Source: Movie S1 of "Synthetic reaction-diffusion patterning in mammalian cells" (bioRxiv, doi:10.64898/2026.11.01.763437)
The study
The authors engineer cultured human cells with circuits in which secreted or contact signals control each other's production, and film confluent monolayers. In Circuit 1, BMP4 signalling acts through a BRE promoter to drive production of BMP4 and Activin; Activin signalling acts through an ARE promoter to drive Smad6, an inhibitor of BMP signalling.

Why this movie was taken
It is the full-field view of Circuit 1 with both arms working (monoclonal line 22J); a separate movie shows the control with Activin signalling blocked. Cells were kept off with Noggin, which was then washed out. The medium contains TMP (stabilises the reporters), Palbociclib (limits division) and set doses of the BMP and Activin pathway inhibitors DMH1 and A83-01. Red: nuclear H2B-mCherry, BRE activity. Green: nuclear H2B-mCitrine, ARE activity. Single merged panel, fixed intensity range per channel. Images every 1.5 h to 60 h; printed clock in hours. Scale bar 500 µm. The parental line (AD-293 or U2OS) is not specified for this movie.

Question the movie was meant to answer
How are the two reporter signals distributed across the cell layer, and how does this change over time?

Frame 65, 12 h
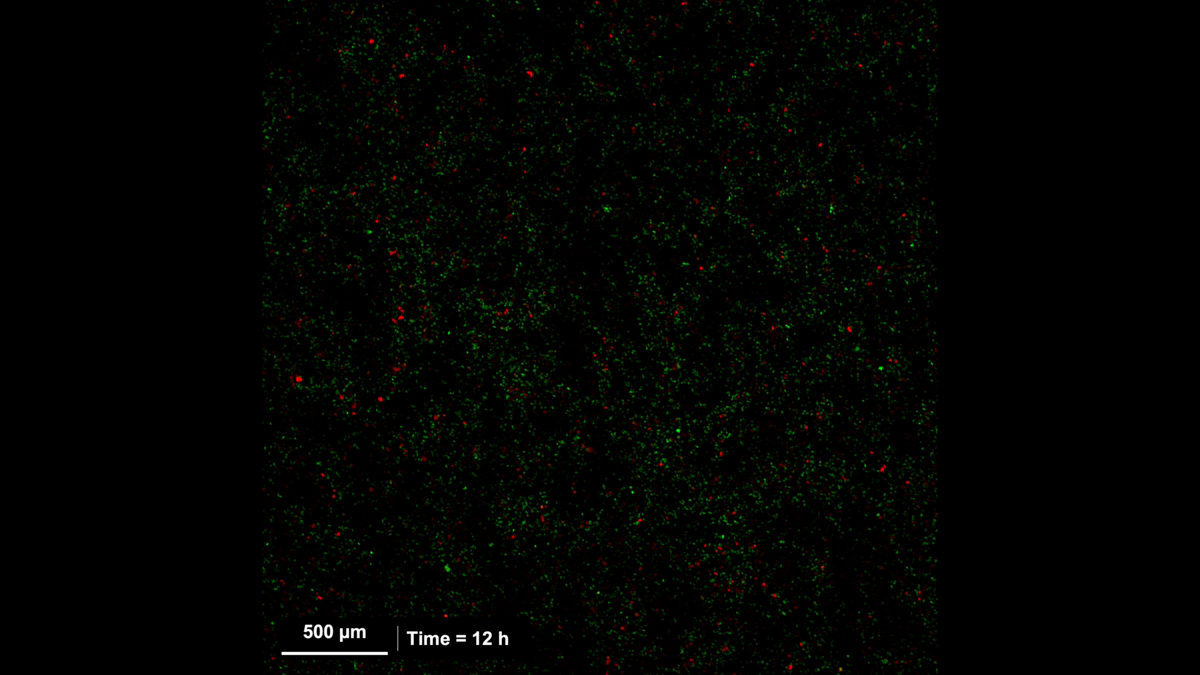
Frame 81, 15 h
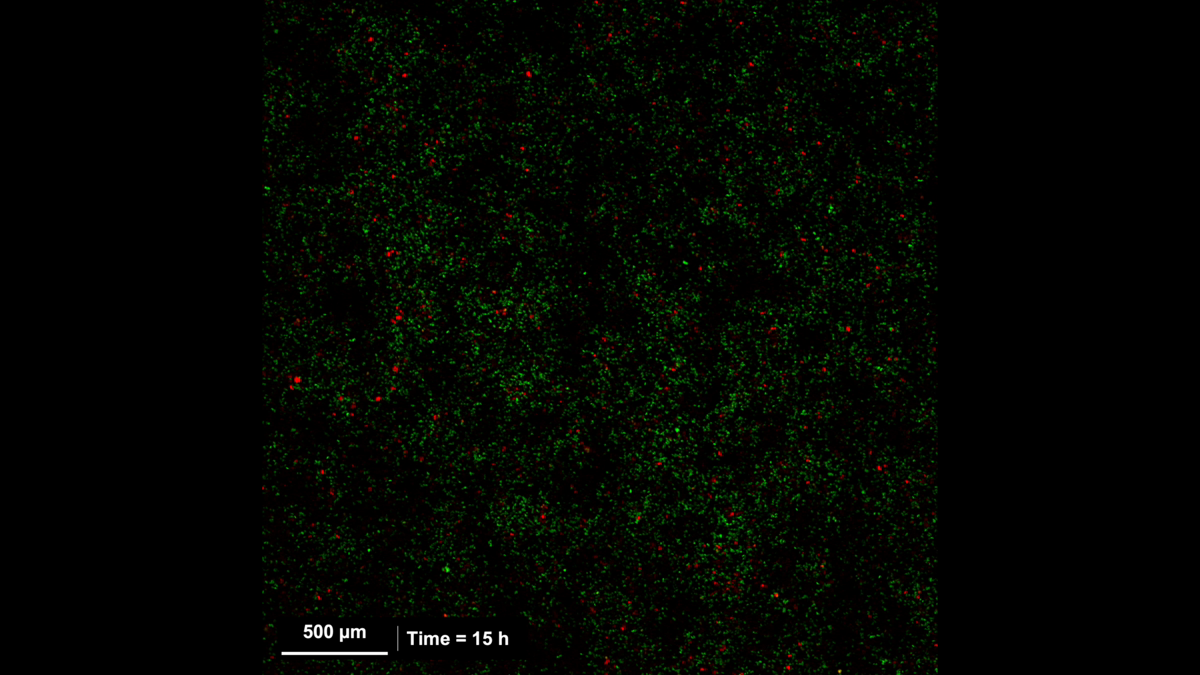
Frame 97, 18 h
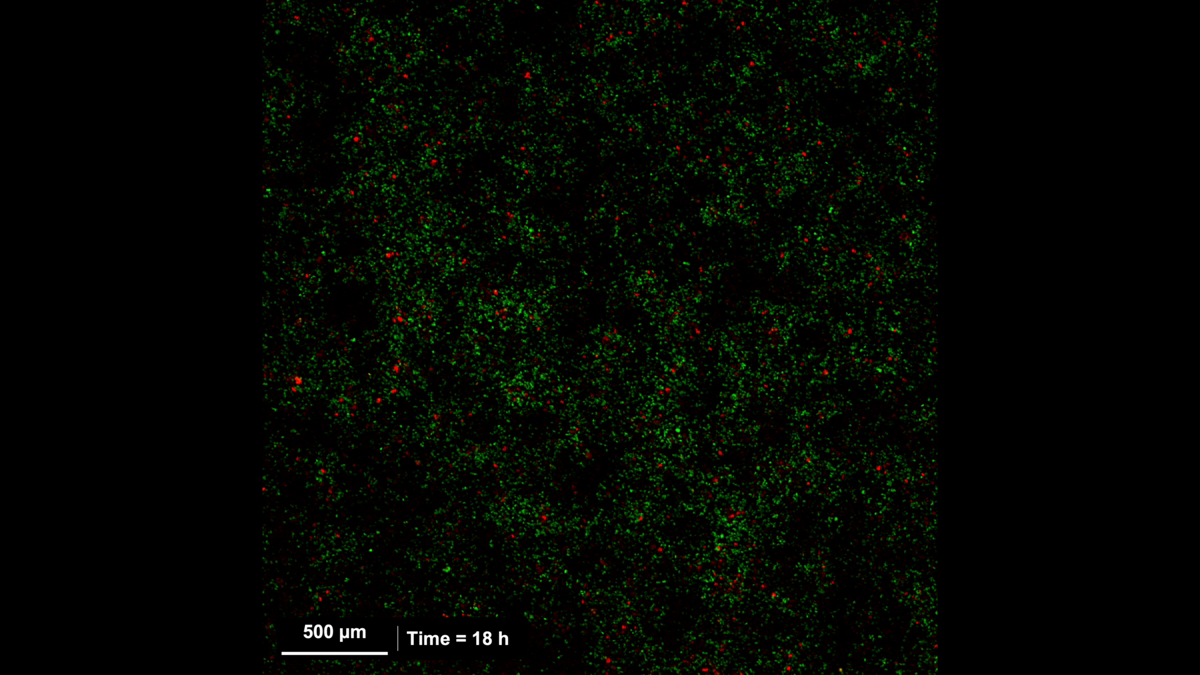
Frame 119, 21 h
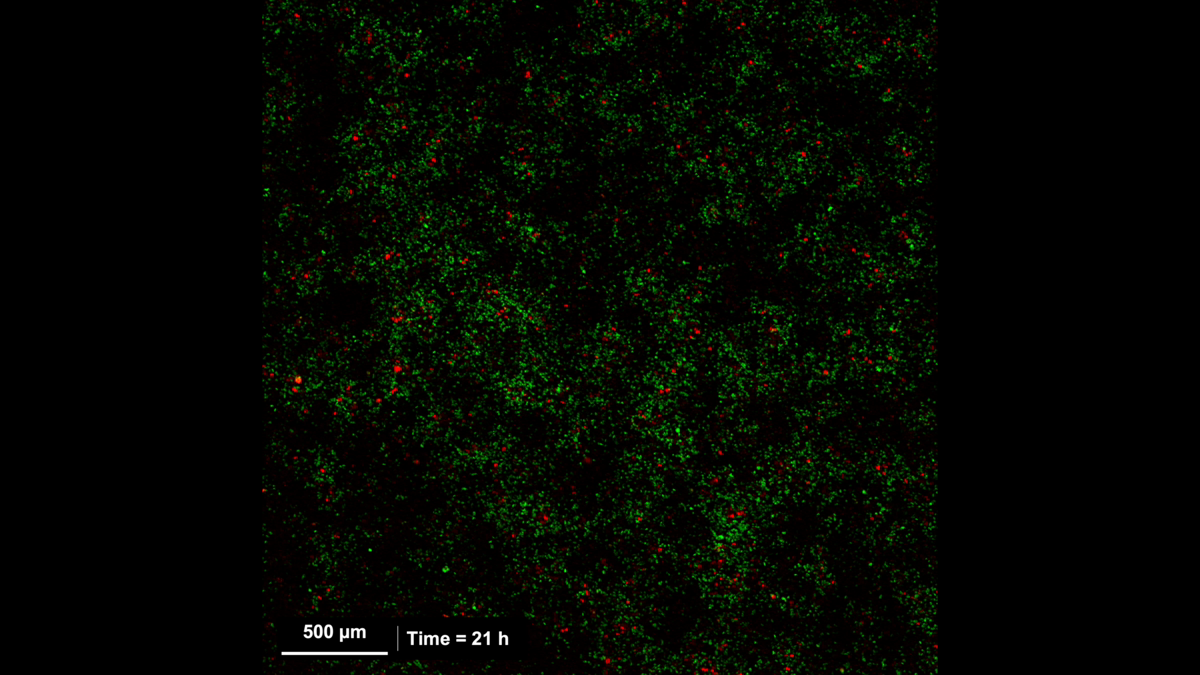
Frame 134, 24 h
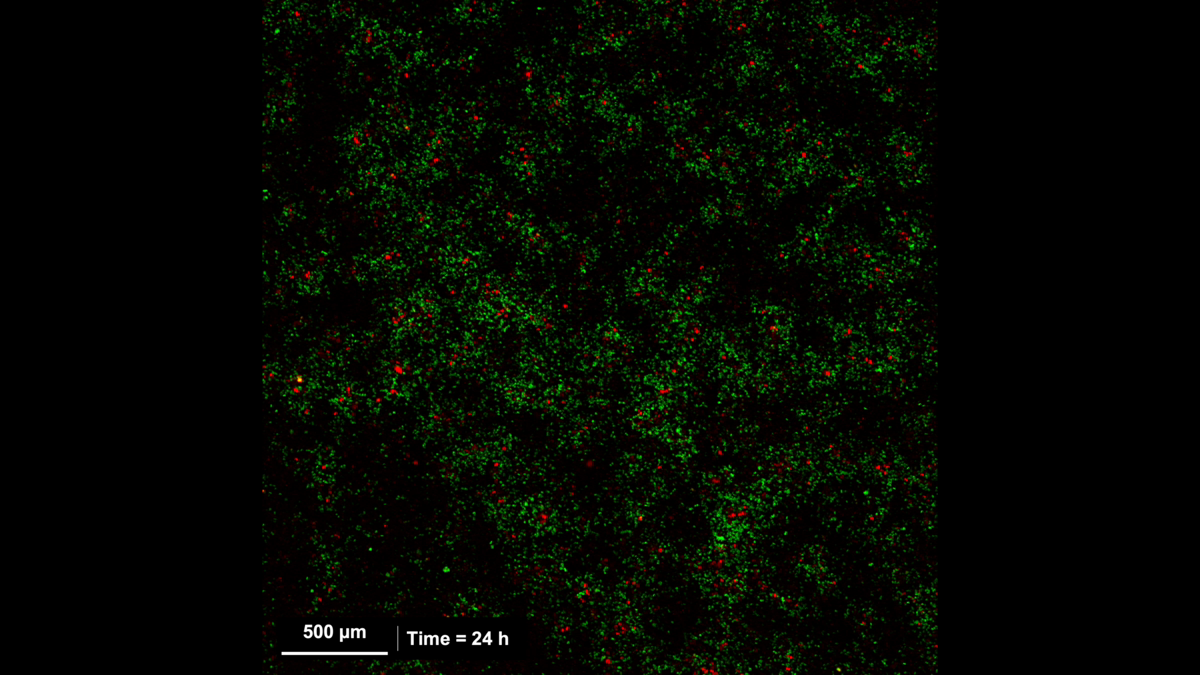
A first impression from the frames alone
An early BRE/ARE neighbourhood is extinguished while stronger neighbours survive. Seen: at 12-21 h this site has a dense ARE patch around several BRE nuclei and looks like the other founding sites. By about 28.5 h its BRE nuclei have mostly faded and its ARE thins through about 34.5 h, while groups above left and to the right grow. Faint ARE later returns to the area. Inference: this is the outcome expected if overlapping Activin/Smad6 fields from stronger sources suppress a weaker producer group, so its own Activin supply then fails. Local cell loss, movement or focus could give the same picture. The background predicts inhibition in general, but not that an established site can be erased rather than merely kept from growing.

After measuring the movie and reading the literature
An early signalling patch fades beside stronger neighbours
In a sheet of engineered human cells, one small early group that had switched on an activating signal faded back down while nearby groups grew, which is the domain competition the authors themselves describe and illustrate at another spot in the same movie.

No test here shows that neighbours caused this loss, and the one field-wide test with some power came out against it. The loss itself is real, at one site. Just below the later central gap, about five BRE-positive nuclei lit up at 9-12 h inside one of the densest ARE patches in the layer. Their peaks rose until 15-19.5 h and then dimmed, mostly within a few pixels of where they began, one of them more slowly. Local ARE went from 2.3 times the field mean at 21 h to 0.9 times at 36 h, while groups above-left, left and right brightened two- to four-fold. Drift and saturation do not explain this. The neighbours are 320-490 µm away, not 200-300 µm, and ARE returned strongly by 60 h.

The best reading is that the Activin/Smad6 arm switched off BMP signalling in a weak group and the reporters then decayed. In the adjoining gap ARE fell with an apparent half-life of about 12.7 h, close to the 12.4 h given for mCitrine. Across the field 122 of 410 early nuclei lost at least half their BRE signal in 15 h. With Activin signalling blocked it was 1 of 217 by clock and 1.4-2.6% when the start was moved to bracket the same stage. This is one well of each kind, and a general BRE rise in the control could mask transients.

Who supplied the inhibitor is open. Among 315 interior nuclei dimness predicted loss; the strength of neighbours at 80-500 µm did not, nor did local ARE. Group-level tests were null, but missed the authors' own example and do not count. This site had nearly the highest ARE and nearly the lowest BRE/ARE ratio of 103 early groups, so shut-off by its own delayed feedback is about as likely as suppression by neighbours.

The paper already reports the phenomenon: neighbouring domains appear to compete as inhibitory zones overlap, and some regress. Fig. 2C iii and Movie S4 show a middle BRE group lit by 15 h and nearly gone by 45-60 h between two growing ones, about 1 mm away in this same movie. Movie S3 is another zoom, ending just short of this site. Fig. 2D and S7 count the loss of small domains over five movies and show the control lacks it. That an established site can be erased is therefore the authors' own result. What remains is a second instance, its ARE time course and an inconclusive neighbour test.

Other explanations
1. Self-extinction: the group's own delayed Activin/Smad6 feedback shuts it off, without neighbours. For: ARE at the 99th percentile with BRE/ARE at the 4th, 1 of 1 site; no neighbour effect in 315 nuclei. Against: the above-left group had similarly high ARE and grew; local ARE did not predict loss across 315 nuclei or across groups. About 40%, possibly together with neighbours.
2. Cell loss, extrusion or migration. Against: gradual dimming at near-fixed positions; 1.4-2.6% loss in the control. No constitutive nuclear marker, so not excluded for single nuclei. About 10%.
3. Bleaching, focus, drift or display. Against: nearby nuclei brighten at the same time, fixed range, drift under 2 px. About 3%.
4. Transient noisy BRE activation followed by reporter decay, with no inhibition needed. Against: the stage-bracketed control shows almost none. But general BRE rise in the control could mask such transients. About 7%.

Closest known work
The source preprint (opened) is nearest: same phenomenon, same movie, different site, with the same competition reading. Left as new: a second instance, its ARE time course, and an inconclusive neighbour test.
PMC6303393, synthetic Nodal-Lefty pattern in HEK293, 2018 (opened, passages read): positive domains grow, slow at about 30 h and form a clear pattern by 36 h. Same activator-inhibitor logic in a monolayer; the passages read did not describe an established domain being erased.
PMC7563139, Compete or Coexist, 2020 (opened, passages read): theory and Cdc42 review in which larger spots grow while smaller ones dissolve. Same outcome, but by depletion of a conserved protein inside one cell rather than by a secreted inhibitor between cells.

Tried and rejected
Group-level tests of loss against neighbour pressure, distance to a stronger group and local ARE were null, but detection missed the known S4 example, so they are uninformative. With looser detection own strength did not predict group fate either. Re-colonisation of lost sites: only 17% of six lost groups regained their 18 h BRE by 60 h, against 65% of kept groups. Same site as Fig. 2C iii or inside Movie S3: rejected by template match. Tracking S4 nuclei one by one failed because tracks merged; only group values were used. A clock-only control comparison was replaced by stage-bracketed starts.

